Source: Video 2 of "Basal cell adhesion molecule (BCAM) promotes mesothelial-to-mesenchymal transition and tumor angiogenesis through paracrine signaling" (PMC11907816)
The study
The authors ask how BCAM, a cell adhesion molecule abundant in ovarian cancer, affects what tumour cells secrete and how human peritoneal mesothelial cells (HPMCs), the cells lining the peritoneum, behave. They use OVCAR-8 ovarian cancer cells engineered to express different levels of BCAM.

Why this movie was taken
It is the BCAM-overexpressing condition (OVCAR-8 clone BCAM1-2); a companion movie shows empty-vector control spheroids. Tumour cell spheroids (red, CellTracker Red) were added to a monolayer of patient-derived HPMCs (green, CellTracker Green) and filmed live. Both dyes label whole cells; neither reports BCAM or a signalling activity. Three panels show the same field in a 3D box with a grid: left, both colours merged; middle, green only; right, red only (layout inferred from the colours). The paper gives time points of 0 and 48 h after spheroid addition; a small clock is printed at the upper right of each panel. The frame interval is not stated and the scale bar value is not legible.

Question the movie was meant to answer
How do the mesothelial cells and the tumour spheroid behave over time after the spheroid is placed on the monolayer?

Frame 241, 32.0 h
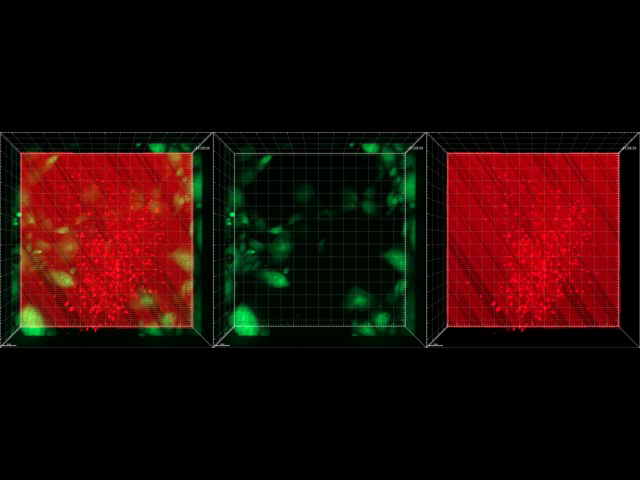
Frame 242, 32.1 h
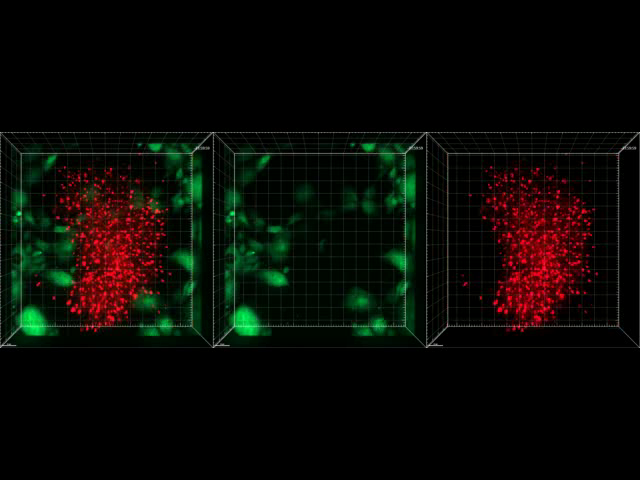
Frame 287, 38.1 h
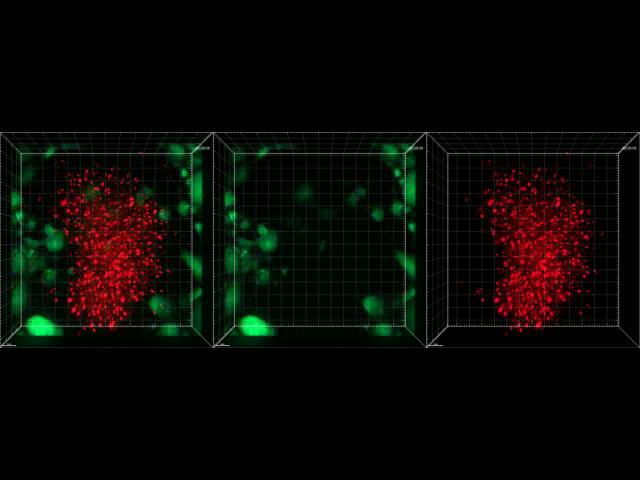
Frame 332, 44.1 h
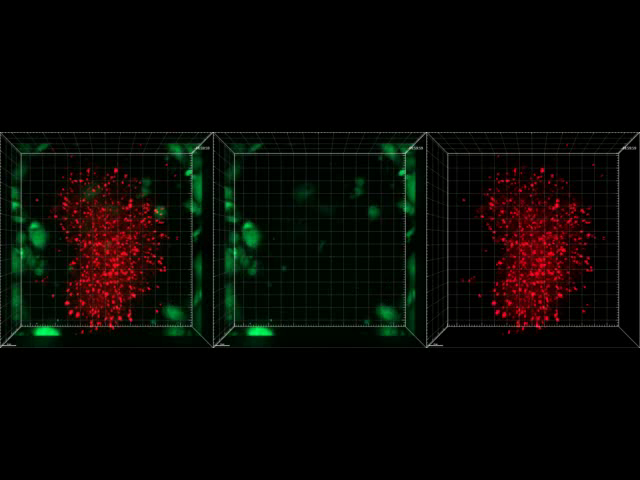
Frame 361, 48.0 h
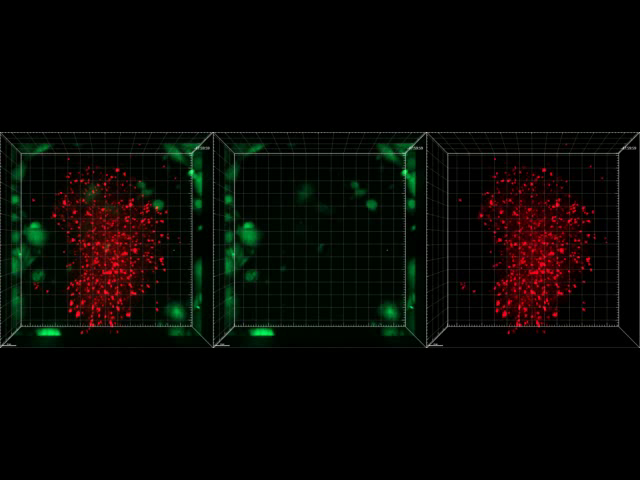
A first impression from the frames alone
One HPMC withdraws, then turns back toward the tumour after about 42 h. Seen: this compact HPMC moves outward from about 34 to 42 h. Between the 42.4 and 43.9 h images it turns, and it drifts back toward the spheroid until 48 h. By eye the return is roughly 5% of the field width. A neighbouring HPMC at the field edge hardly moves as the turn begins, so stage drift explains it poorly. Inference: withdrawal is not a permanent one-way repulsion. The cell may have lost an outward pull when a junction failed, recoiled on an inner attachment, or begun exploring bare matrix. The notes describe only outward movement for the lining, so this is a real exception.

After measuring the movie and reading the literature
A mesothelial cell wobbles beside the tumour
One lining cell beside a tumour cluster moved outward, came part of the way back mainly in a single one-hour step and then slid along the edge; two cells in the control movie make larger inward moves, so this says nothing special about BCAM.

What cannot be tested comes first: these whole-cell dyes show neither junctions nor matrix fibres, so no mechanism for the turn is established, and there is one field per condition.

The first reader singled out one mesothelial cell on the right flank, said to retreat until about 42 h and then turn back toward the tumour. The cell is there and is one object from 34 to 48 h. The picture changes about hourly, so the return covers only seven time points.

The path is a wobble. The cell moves out until 39 h, in at 40 h, out again until 42 h, then in by 7 px in one step. Afterwards it mainly slides along the margin. Horizontally it comes back by 4-6% of the box width, as the reader estimated. From the centre of the tumour mass, though, the net return from the peak is only 1.5%, and the cell ends slightly farther out than at 41 h. The peak image also has a flat edge on a compression-block border. Drift is excluded by registration with a positive control.

Is it a real exception? Shuffling the cell's own steps produces as large an excursion in 11-13% of orders, so its reversal is not clearly more than irregular stepping, although the test is weak for one cell. In the control movie two cells, followed as single objects, move inward by 7% and 9% of the width. Control registration is less certain, but the worst estimate would remove only about 2%. Return movement therefore does not depend on BCAM.

Some results go against calling it ordinary. The 42-43 h step is the largest this cell makes, and few other convincing reversals were found among the BCAM tracks. An apparent difference in reversal rate between the movies did not survive inspection: several tracks switch cells or wander inside large diffuse bodies. I withdraw it.

The best account is irregular movement of one cell added to a general outward movement. A released link, contact repulsion or a pull from tumour cells is not excluded. The strand-like line at 42 h lies on a grid line, and the neighbouring cell does not visibly touch the target.

The paper reports movement away and shows only start and end stills; its supplementary figures do not show this experiment. Turns against a directional bias are expected in biased persistent random walks, described for endothelial cells. What remains is one small example, of low interest.

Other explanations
1. Recoil after an outward link failed (about 10%). For: one large step at 42-43 h with the neighbour moving slightly outward. Against: no link is resolved; the faint line at 42 h lies on a grid line and block border; a similar smaller dip came at 40 h.
2. Contact repulsion from the outer HPMC (about 5%). For: centre distance 21 px at 42 h, 27.5 px at 43 h. Against: edges stay about 9 px apart at 42 h, and centres were as close (20-21 px) at 37-39 h; the first dip at 40 h did follow that approach.
3. Pull or carriage by tumour cells at its inner side (about 10%). For: red points overlap it again from 43 h. Against: the red mass as a whole does not shift. Overlap is in projection; individual tumour cells were not tracked.
4. Codec and perspective rendering as the main cause (about 10%). For: the peak image is distorted. Against: the horizontal return from the undistorted 41 h point is still 4.1%. A height change would move the cell radially, and the track is largely sideways (inference).
5. Stage drift: excluded. Identity swap at 34-48 h: not seen.

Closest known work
Nearest opened: PMC8745078 (passages) - endothelial cells in wound healing as a biased persistent random walk, which allows turns against the bias; same kind of motion, other cell type, no tumour. PMC11907816 (source, opened): same movie, net outward movement only. PMC9842900 (opened, passages): same group's clearance assay, measured as cleared area at 48 h. PMC12110144 (opened, passages): OVCAR8 and endometriosis spheroids push mesothelial cells away; no return in passages read. PMC5847236 (opened, passages): simulated clearance with random directions. PMC3269166 and PMC3346628, the original clearance papers: could not be opened, so a report of returns there is not excluded. Left as new: one example of a partial return in an HPMC next to a spheroid.

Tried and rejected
A BCAM-versus-control reversal rate (1 of 92 against 13 of 60 tracks at 4% or more) is withdrawn. Viewing the tracks showed that the largest control track (9.4%) and others switch between cells, several control tracks wander inside one or more large diffuse bodies, and one looks like debris; the largest BCAM track also looks like a switch. The target's own automatic track was checked only for 34-48 h. Control drift is less certain than in the main movie: red registration gives -0.2 px (30-40 h) but -3.9 px (34-42 h) vertically, and hourly steps sum to -0.9 px over 26-48 h; the positive control read (0.5, 4.0). Even -3.9 px (2.3% of width) would leave most of the 9.0% and 7.1% moves. Perspective could also contribute there. Raw red-panel correlation was rejected because the static grid can force zero, and was repeated without it. The first tracker merged neighbours and was discarded for them; the re-tracked neighbour is lost after 44 h at the box edge.

